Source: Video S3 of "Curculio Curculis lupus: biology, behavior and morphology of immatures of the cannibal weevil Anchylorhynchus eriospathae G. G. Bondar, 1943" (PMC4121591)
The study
The authors collected this beetle from flowers and fruits of the palm Butia eriospatha in São Paulo, Brazil, where its larvae feed inside. They reared it in the laboratory, described its immature stages and tested how larvae of different ages behave towards each other.

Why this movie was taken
It is part of the encounter tests, in which an infested flower or fruit was opened and another larva placed with the occupant. Each combination of instars was tested five times. Here a first-instar larva (the smaller one) was offered to a second-instar larva (the bigger one) immediately after the fruit was opened. It is a single close-up view in natural colour, with no stain or marker; the first frame is out of focus. The camera set-up for the movie, frame interval and playback speed are not stated, and there is no clock or scale bar. For size, the paper gives about 1.5 mm length for first instars and 3.0–5.1 mm for second instars.

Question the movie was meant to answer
How do a second-instar and a first-instar larva behave when placed together?

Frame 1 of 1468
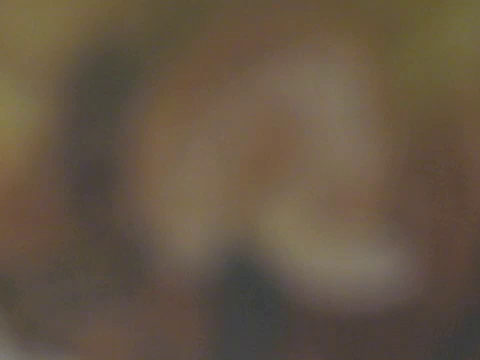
Two weevil larvae of different ages are being brought together inside an opened *Butia* flower or fruit, a closed food supply that normally houses its occupant alone with its meal. A weevil larva is typically a legless, soft-bodied grub. It moves by passing waves of contraction along a fluid-filled body wall, and its main hard parts are the head capsule and the paired mandibles, worked by large muscles inside the head. The same jaws that cut plant tissue can therefore grip or pierce another larva's thin cuticle. In other insects that feed inside seeds and fruits, larvae sharing a small resource often fight or kill one another, probably because food and space are limited and neither can easily leave. The test asks whether these two tolerate, avoid or attack each other, and whether the second instar, two to three times longer at 3.0–5.1 mm against about 1.5 mm, has the advantage.

The state of the encounter cannot yet be read. Pale, curved masses lie among brownish plant tissue and probably include larval body, but defocus hides heads, mandibles and segment folds. I cannot separate the two animals, or say whether they are touching, moving or injured.

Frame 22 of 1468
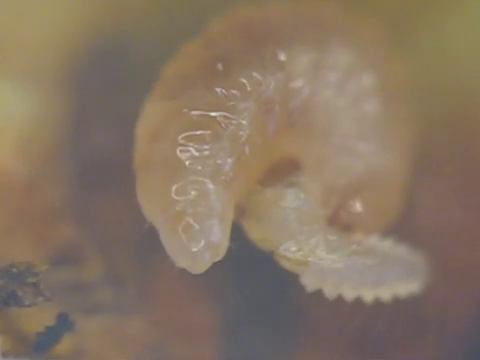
The larvae are already in close contact: the second instar is curled into a C around the first instar, which lies across the open side of the curl. As focus sharpens, the amber, shiny cap at one end of the larger larva is probably its head. The darker mouthpart region at its tip sits against the smaller larva's flank, so its jaws are within reach. The first instar's front end is tucked into the curl, where the brown patch is probably its own head capsule facing the larger larva's belly. Either animal could therefore bite, but I see no open mandibles, puncture or leaking fluid.

The first instar's hind body is flattened, with a row of pointed lobes along each side, unlike the plump, smoothly curved second instar. These lobes may help it grip or push, though that is a guess. Both keep the same posture, so a hold, a defensive curl or simple confinement all remain possible.

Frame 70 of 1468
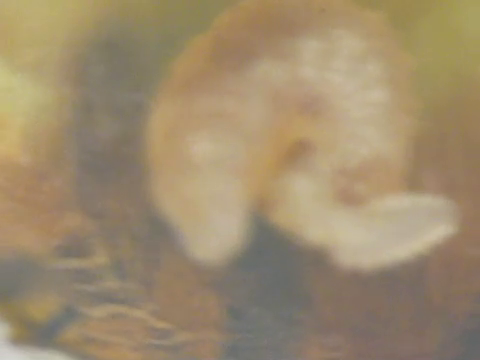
The first instar's flattened hind body swings up toward the second instar's head, in step with a smaller lift of that head, so the two animals are mechanically coupled. The hind body first slopes away from the larger larva, then levels out and finally tilts upward, rising by roughly a quarter of the smaller larva's length, mostly in the last third of the interval. The second instar's head and the first instar's front end rise with it by much less, while the second instar's tail stays still.

Two causes fit. The first instar may be bending itself, shortening longitudinal muscles on one side against the pressure of its body fluid, and pushing the larger head along. Or the second instar may already be working its head against the flank, levering a longer free end through a wider arc. The hind body moves much farther than the head, which favours some active bending, but a lever would also magnify the motion.

The second instar keeps its C-shaped curl, and I see no open strike, retreat, wound or leaking fluid. The lobes fade with focus, so they need not have been withdrawn.

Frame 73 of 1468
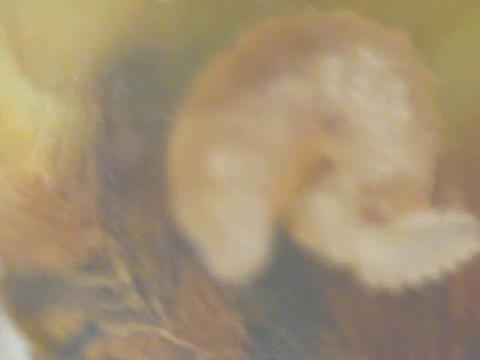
Neither larva visibly changes its behaviour over these three frames: both shift together with the surrounding plant tissue, so this is movement of the view or the fruit, not crawling or dragging. The first instar keeps its hind body bent up beside the second instar's head, with its front end still tucked against the larger larva's belly. The second instar stays curled around it, with no visible strike or release.

The first instar's pointed side lobes are distinct again as focus returns, with the body in the same bend. This supports the earlier reading that they had only blurred. They are probably fixed outgrowths of the body wall, though their use in gripping or pushing remains a guess. So short an interval cannot separate a mandible grip from simple wedging, and I still see no wound or leaking fluid.

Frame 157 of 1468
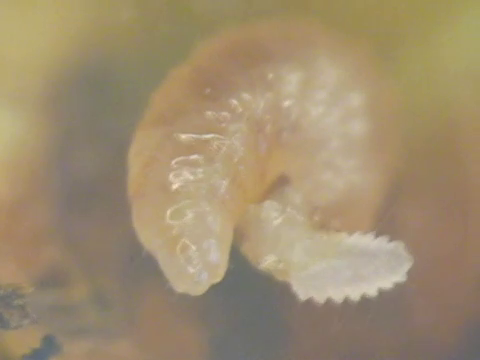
The first instar's hind body now swings repeatedly, rising toward the larger larva's head and dropping away about five times at fairly even spacing, roughly one stroke every 15 frames. The earlier bend was therefore one phase of a rhythm, not a fixed brace. The second instar's head and the first instar's front end bob in the same rhythm, while the second instar's tail hardly moves. The larger larva may be working its jaws into the flank and rocking its captive, or the captive's alternating muscle contractions may be shaking the head that holds it; the frames do not separate these.

Sharper focus strengthens the reading that the brown patch is the first instar's head capsule: it has a clear border with the pale thorax and faces the larger larva's belly. By the end, less of it shows above the thorax, so the larva has probably pushed inward, turned or drawn its head back. Pushing in would fit biting, but its mandibles remain hidden.

The second instar holds its curl throughout. The shine on both bodies is probably moist, folded cuticle; I cannot identify leaking haemolymph or a wound.

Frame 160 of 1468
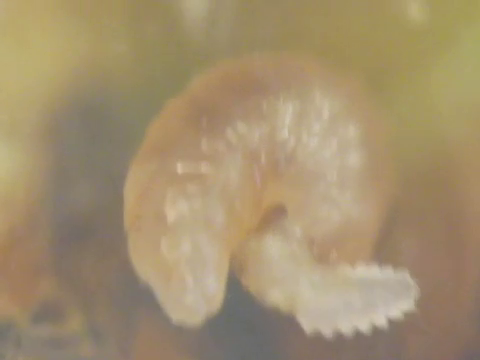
The pair drops together: the second instar's curl, the first instar and the surroundings all move down by nearly the same amount, so this is most simply a movement of the view or of the fruit. During the drop, the first instar's hind body also slides outward relative to the second instar by about a tenth of its own length. Its bending or stretching therefore probably continues through the jolt. Its front end stays against the second instar's belly, so the contact survives. That fits a mandible grip by either larva, but wedging in the curl or sticking through moist cuticle would hold it as well.

A little more of the first instar's brown head capsule seems to show above its thorax. It may have eased its head out slightly, which would weaken the idea of steady inward pushing, but motion blur could also thicken the patch. The second instar's head remains beside the smaller larva's flank, with no visible strike, release or wound.

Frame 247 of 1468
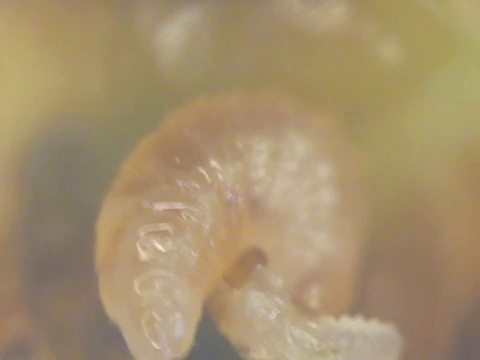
The first instar's hind body keeps swinging beside the second instar's head, with two clear rises and drops early in the interval and a weaker third. The spacing is close to that of the earlier strokes, and the larger head lifts slightly with them. The movement therefore weakens rather than stops, though the hind body later reaches the edge of view and cannot be followed well. Tiring of the captive or a pause in the larger larva's jaw work could both cause this.

The first instar keeps its head against the second instar's belly. Its brown, hardened head capsule is now clearly outlined behind, with its darker front end directed into the inner side of the curl, where mandibles would lie. That fits a bite or grip, but the jaws and any puncture remain hidden. More of the capsule is visible than before, so the head may have eased out or turned slightly; much of the gain comes with a change of focal plane, so I would not call it a withdrawal.

The second instar's free end tapers through soft, wet folds without a head capsule, supporting the reading that this is its tail and that its head lies beside the first instar's flank. The finely wrinkled cuticle on both animals gives no clear sign of haemolymph loss.

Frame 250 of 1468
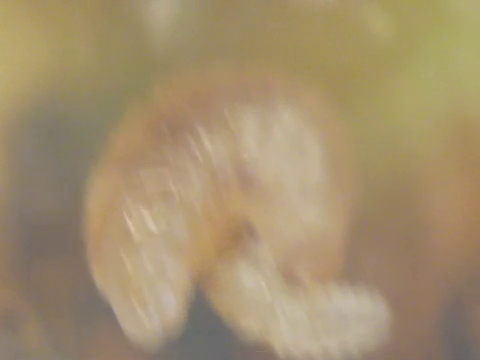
Neither larva visibly changes its behaviour. The second instar's curl, the first instar's body and the surrounding plant tissue all shift together, so this is again a movement of the view or fruit rather than crawling, struggling or dragging. The first instar's head stays against the second instar's belly through this second jolt. The contact is therefore persistent, but a jolt shared by both animals puts little strain on it and cannot separate a mandible grip from wedging.

The shift brings the second instar's free end fully into view: it narrows to a blunt, pale tip with no hardened head capsule, which strengthens the reading that this is the tail. The larger larva's jaws therefore probably remain beside the first instar's flank, with no visible strike. The first instar's head capsule looks fainter only because of motion blur, so I infer no pushing in or withdrawal, and any wound would be hidden.

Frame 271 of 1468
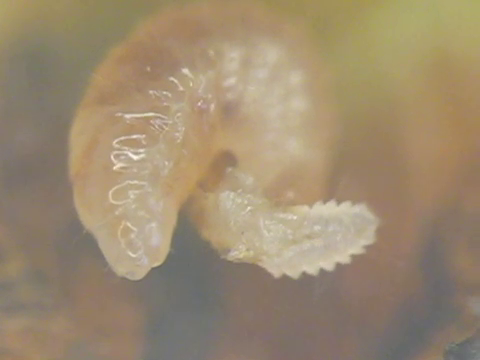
The first instar's hind body rises again beside the second instar's head, so the swinging continues. For about the first half of the interval the pair mostly shifts as one with the view. The hind body then lifts, and its upper edge closes on the larger larva's head. That head and the first instar's front end lift a little at the same time, so neither end is a truly fixed point. The first instar may be shortening longitudinal muscles along one side, or the larger head may be levering it.

As focus returns, the first instar's head capsule is about as exposed as before the jolt, which supports reading its fading as blur. Contact that persists through repeated movement fits a mandible grip somewhat better than sticking, but wedging remains possible.

The first instar's midbody shows glistening creases and a yellowish fold where the thicker front meets the flat hind part. These could be twisted cuticle or a wound; I see no spreading fluid. The second instar holds its curl, with no open strike.

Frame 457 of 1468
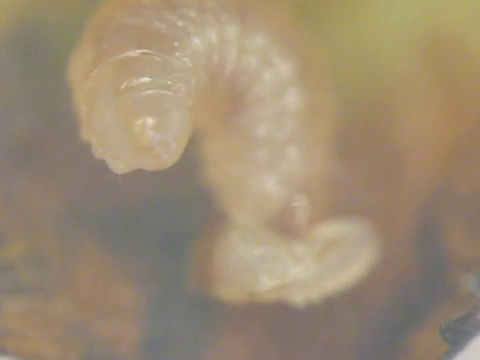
The second instar opens its curl and carries the first instar with its front end, so the hold is probably the larger larva's mandibles closed on the smaller one's midbody. The first instar is first rolled and tilted within the curl; while it is rolled, the larger larva's reddish head shows briefly beyond the captive's edge. Later it is swung sharply up and outward, then lowered again as the second instar straightens its front half and draws up its tail. Throughout, its flank stays at the second instar's head. Contraction of the larger larva's body-wall muscles against its body fluid would power this, perhaps to reposition or subdue its captive.

The first instar's brown head capsule is carried away from the place on the second instar's belly where it lay, yet the pair stays joined. This argues against the first instar's bite as the bond: its head was probably only resting there. Its earlier bending was therefore a struggle, or the effect of the larger jaws working on it.

A dark mark comes fully into view on the first instar's flank as it rolls. It sits in the front third, ahead of the gripped zone, so a wound from this hold is less likely than a spiracle or dirt. The jaws and any puncture remain hidden.

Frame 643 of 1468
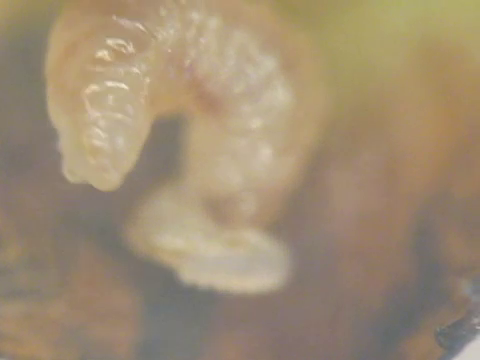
The second instar keeps its hold on the first instar and swings it repeatedly, so this is a sustained, rhythmic action rather than a single repositioning. At least twice, its front half tips the captive steeply upward, curls inward to bring it under the tail, then straightens again. The tail works in step, drawing up as the curl closes and lengthening as it opens. Waves of body-wall contraction pushing body fluid back and forth would explain this; they may be crawling waves without a foothold, or help work the jaws into the captive.

The first instar stays attached at midbody and takes up nearly the same posture in each matching phase. It is therefore probably being swung passively, though weak struggling could be hidden.

The dark mark returns at the same place on its body without visible spreading. That makes loose dirt less likely but still fits a spiracle or small puncture. The mandibles remain hidden, and I see no clear haemolymph loss.

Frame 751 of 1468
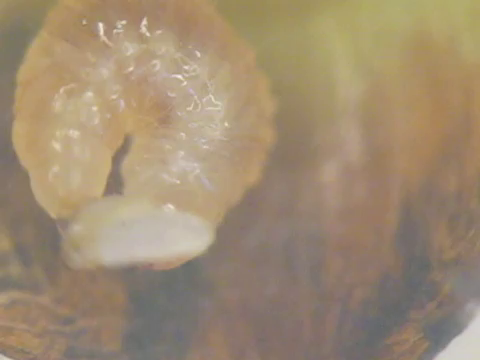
The second instar keeps its head pressed into the first instar's midbody through more swings, then closes its curl into a nearly complete ring and draws the captive across the opening. When focus sharpens shortly before the closure, its amber head capsule sits in a deep crease, with the smaller body bent in a V around it. This is the strongest support yet for a mandible grip, though the jaws and any puncture remain hidden.

The closing curl rolls the first instar so that its broad, pale surface faces us; the reddish-brown edge below it is probably the larger larva's head, now behind the captive. The tail stays extended and meets the captive's other end, so tail and front half are not locked into the single rhythm I described. The tail may help steady the captive for biting. I see no clear independent struggling or spreading haemolymph; the whiter appearance may be lighting, so death cannot be inferred.

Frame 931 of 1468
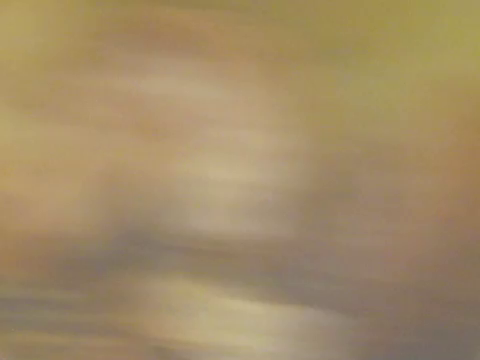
The second instar reopens its ring and then shifts its hold forward, from the first instar's midbody to just behind its head. At first its amber head capsule sits in the inner bend of the smaller larva and stays there as the captive rolls, even when its tail lies apart. The tail is therefore not needed for the hold, which weakens my idea that it steadies the captive and favours a mandible grip. Later in the interval the dark mouthpart tip shows near the smaller larva's brown front end instead, with a clear gap behind it. The jaws may have slid forward, or let go and bitten again; a bite near the head could reach nerve centres and major muscles, though any such effect is a guess.

The first instar's lobed hind body changes shape several times. It slopes away, curls up around the larger head into a U, straightens as the captive rolls, curls up once more, and then sags away before the end. Its own muscles could do this in a struggle, or the pressing head could fold and release it passively. Its cuticle looks yellowish and translucent again, so the earlier whiteness was probably lighting or focus. I see no spreading haemolymph.

The view jolts once late on, with the contact surviving, and blurs again in the last frame, where the hold cannot be judged.

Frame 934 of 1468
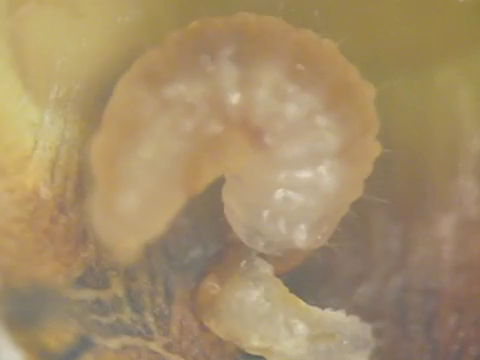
The second instar still has the first instar at its head after the sweep, so the contact survived. In so short an interval the shift is most simply a movement of the view or fruit, and I infer no new behaviour from either larva. As the image steadies, the larger larva's amber head capsule shows as a band just beyond its swollen, pale thorax, pressed against the smaller larva's front end. Its tail hangs well clear on the other side of the open curl. This again fits a hold made by the head alone, probably with the mandibles, though they remain hidden.

The first instar's lobed hind body hangs away from the larger larva's head, much as it did just before the sweep. Its posture therefore did not change while the view was blurred. I see no clear puncture or spreading haemolymph, and cannot tell whether the first instar is still alive.

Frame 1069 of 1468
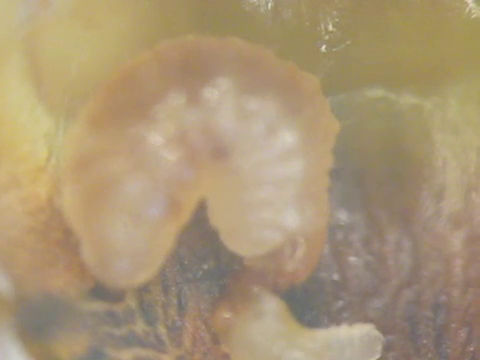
The second instar drags the first instar outward by the front end, lets go, and then takes hold again, so the hold is an action it can break off and resume. It first tucks its head over the smaller larva's head. As it straightens its front half, the smaller larva is pulled along by about a third of its own length, then slips part of the way back as the heads part. A body drawn out and partly springing back is good evidence that it had been gripped, not merely touched.

With the head free, its amber capsule and darker mouthpart tip show plainly, and no piece of the captive hangs from them. The gap also confirms that the brownish, rounded end nearest the second instar is the first instar's own head, so the broken contact was at or near that head.

Late in the interval the second instar curls its front half in again and its head overlaps the smaller larva's front end. The smaller larva then shifts inward and back out with that head while the plant tissue stays still, so the grip has probably been renewed, though I cannot see the jaws close. In between, the freed first instar does not crawl off. Injury or poor footing could explain its staying; I see no definite wound or leaking haemolymph.

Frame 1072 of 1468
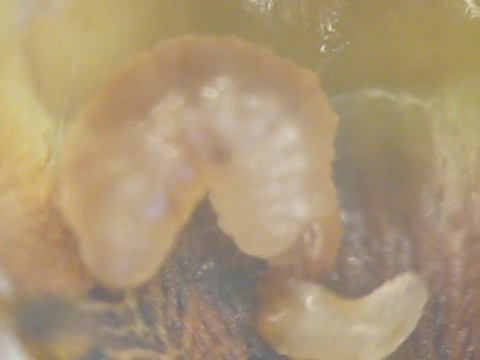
The second instar drags the first instar outward again: its front half swings outward, opening the curl, and the smaller larva is carried along by about a quarter of its length. This is real dragging, not a shift of the view, because the second instar's tail and the plant tissue stay in place. Its thorax moves only a little while the head turns outward on it, so the swinging mouthpart end probably does most of the pulling. It strengthens the suggestion that the renewed contact was another bite. Sticking through wet cuticle is a weaker explanation for so quick a pull, though the mandibles remain hidden behind the joined, reddish-brown front ends.

The first instar's hind body also tips up toward the larger larva, rising more than its front end does and deepening the bend. Muscle contraction could cause this, which would mean it is still alive, but a twist of the gripping head could pivot a limp body the same way. I see no clear wound or leaking haemolymph.

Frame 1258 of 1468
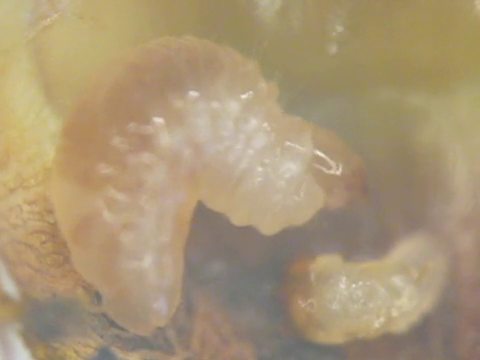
The second instar lets go a second time and turns its head away, leaving the first instar motionless. It first drags the smaller larva a little further outward, then draws it slightly back and lifts it, front ends still joined. When the heads part the smaller larva settles back slightly, as a supported body would once released. The larger larva's amber head, with the darker mouthparts briefly exposed, hovers near the other's head capsule, tucks, and swings up and outward. Its front half contracts and extends freely, so it is still vigorous. I see no piece of the first instar on its mouthparts, so this looks more like attacking than eating, though fluid feeding would be hard to see.

After release, the first instar keeps the same bend, and its head, body outline and surface creases hold their positions. This suggests that much of its earlier swinging was passive. It is probably badly injured or dead, though exhaustion or defensive stillness is possible. Its crumpled, glistening cuticle could reflect lost body fluid, but sharper focus also reveals creases, and I see no definite puncture or haemolymph.

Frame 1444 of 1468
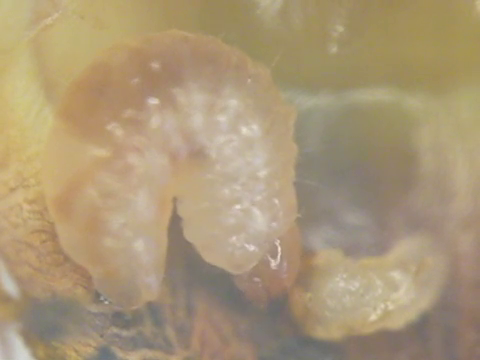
The second instar stays vigorous and brings its head to the first instar several times, but does not seize it. At the start its raised head shows the dark mandibles more plainly than before, with no visible piece of the victim on them. The head then swings down until it meets the smaller larva's head, curls in toward its own tail, stretches down beside the other head again, draws back, and reaches down once more. Local contraction and lengthening of its front half, against its body fluid, probably drive these strokes. In the downward strokes the reddish mouthparts mostly point toward the plant tissue rather than into the other larva. It may be probing for food or shelter, or making crawling movements without a foothold.

The two heads touch or overlap on several of these strokes, including the last, but the first instar is never dragged as it was during the earlier hold, so I would not call any of them a new bite. It keeps the same bend and place throughout, even when touched. This strengthens the case that it is dead or badly injured, though stillness alone cannot prove death. The second instar shows no sustained feeding on it, which fits disabling a rival better than eating prey; I still see no definite puncture.

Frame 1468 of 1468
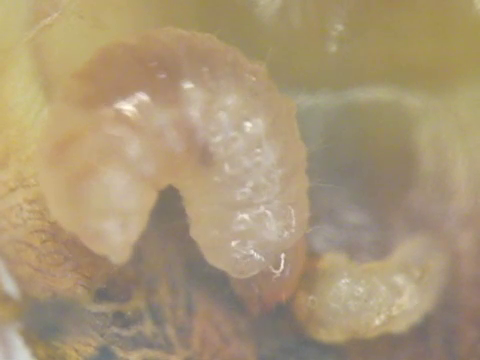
The second instar makes one more stroke of its front half without seizing the first instar. It shortens and tucks its head back from the smaller larva, then stretches it down beside the other's head again. The tail stays extended until late, then draws up as the front half lengthens and the curl opens. That pairing suggests hind-body contraction pushes body fluid forward to help extend the front, as in a crawling or probing stroke. The head again points mainly toward the plant tissue.

The first instar keeps its bend and place as the head leaves and returns, so it is neither gripped nor visibly responding. It is probably dead or badly injured, but the movie ends without proof of death or a definite puncture.

Overall, the larger larva held, swung and twice released the smaller one, then stayed active beside it without obvious feeding. This fits one-sided aggression that removes a competitor, although mandible closure was never seen directly and one trial cannot show how consistent the outcome is.

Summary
Weevil larvae are soft grubs that move by contracting their body wall against internal fluid, and their hard jaws can serve as both feeding tools and weapons. Times are frame numbers, because the frame interval is not stated.

By frame 22 the second instar was curled around the first, its head at the smaller larva's flank. Through frames 22–271 the first instar's hind body swung up and down, at times about once every 15 frames. The larger head bobbed in the same rhythm, so this was a struggle, the working of the larger jaws, or both. Over frames 271–457 the second instar opened its curl and carried the first with its head, then swung it repeatedly. The pair stayed joined when the tail hung free, so the head alone held the captive, probably by mandible grip. Around frames 871–898 the hold moved from the midbody to just behind the smaller larva's head.

At about frames 955–985 the second instar dragged the first outward by its front end and released it; the smaller body slipped part of the way back. It renewed contact near frame 1060, dragged the first again, and released it near frame 1156. From then to frame 1468 the second instar kept moving vigorously, touching the first several times, while the first held one bent posture, probably badly injured or dead.

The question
The second instar behaves as the aggressor: it holds, swings, drags, releases, re-seizes and drags the first instar, which may struggle early and ends motionless. Frames 271–931 show the hold and swinging, frames 955–985 the first drag and release, frames 1060–1156 the renewed hold and second release, and frames 1162–1468 the unresponsive first instar beside an active second instar. I saw no effective retaliation and no obvious feeding on the smaller larva.

The movie answers the question partly. The one-sided aggression is fairly clear, but jaws closing on the victim, a definite puncture and death were never seen. The start of the attack is also missing, since contact already existed when focus sharpened. This is one trial of five, so consistency cannot be judged.

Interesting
1. Release without obvious feeding. The second instar left the body beside its head uneaten, and its mouthparts later pointed mainly at plant tissue. The companion movie of two first instars is captioned as one consuming the other, so eating a victim is possible in this species. Here attack may remove a rival rather than supply food. Moderately sure; fluid or later feeding could be missed. That caption also says the attacked larva still moves its mandibles, so a still body need not be dead. Test: follow pairs for hours, weigh the victims, look for victim DNA in attackers' guts and film the victims' mouthparts.

2. Lobed, flattened hind body of the first instar. Pointed lobes line its sides, whereas the second instar looks plump and smoother. First instars in the companion movie carry the same lobes and long bristles, so this is probably a trait of the stage. It might aid grip, movement or fighting. The shape is clear, but its use is a guess. Test: compare instars by electron microscopy, and film movement and fights between first instars with lobes intact or trimmed.

3. Shared rhythms during the hold. The captive's hind body and the larger head first moved in step, and later the second instar repeatedly curled and straightened with its captive. This could deepen a bite, reflect a struggle, or be crawling without a foothold. Low confidence. Test: film isolated and attacking larvae inside narrow, transparent chambers, with side views of the jaws and with live or freshly killed captives, and compare rhythms and wounds.

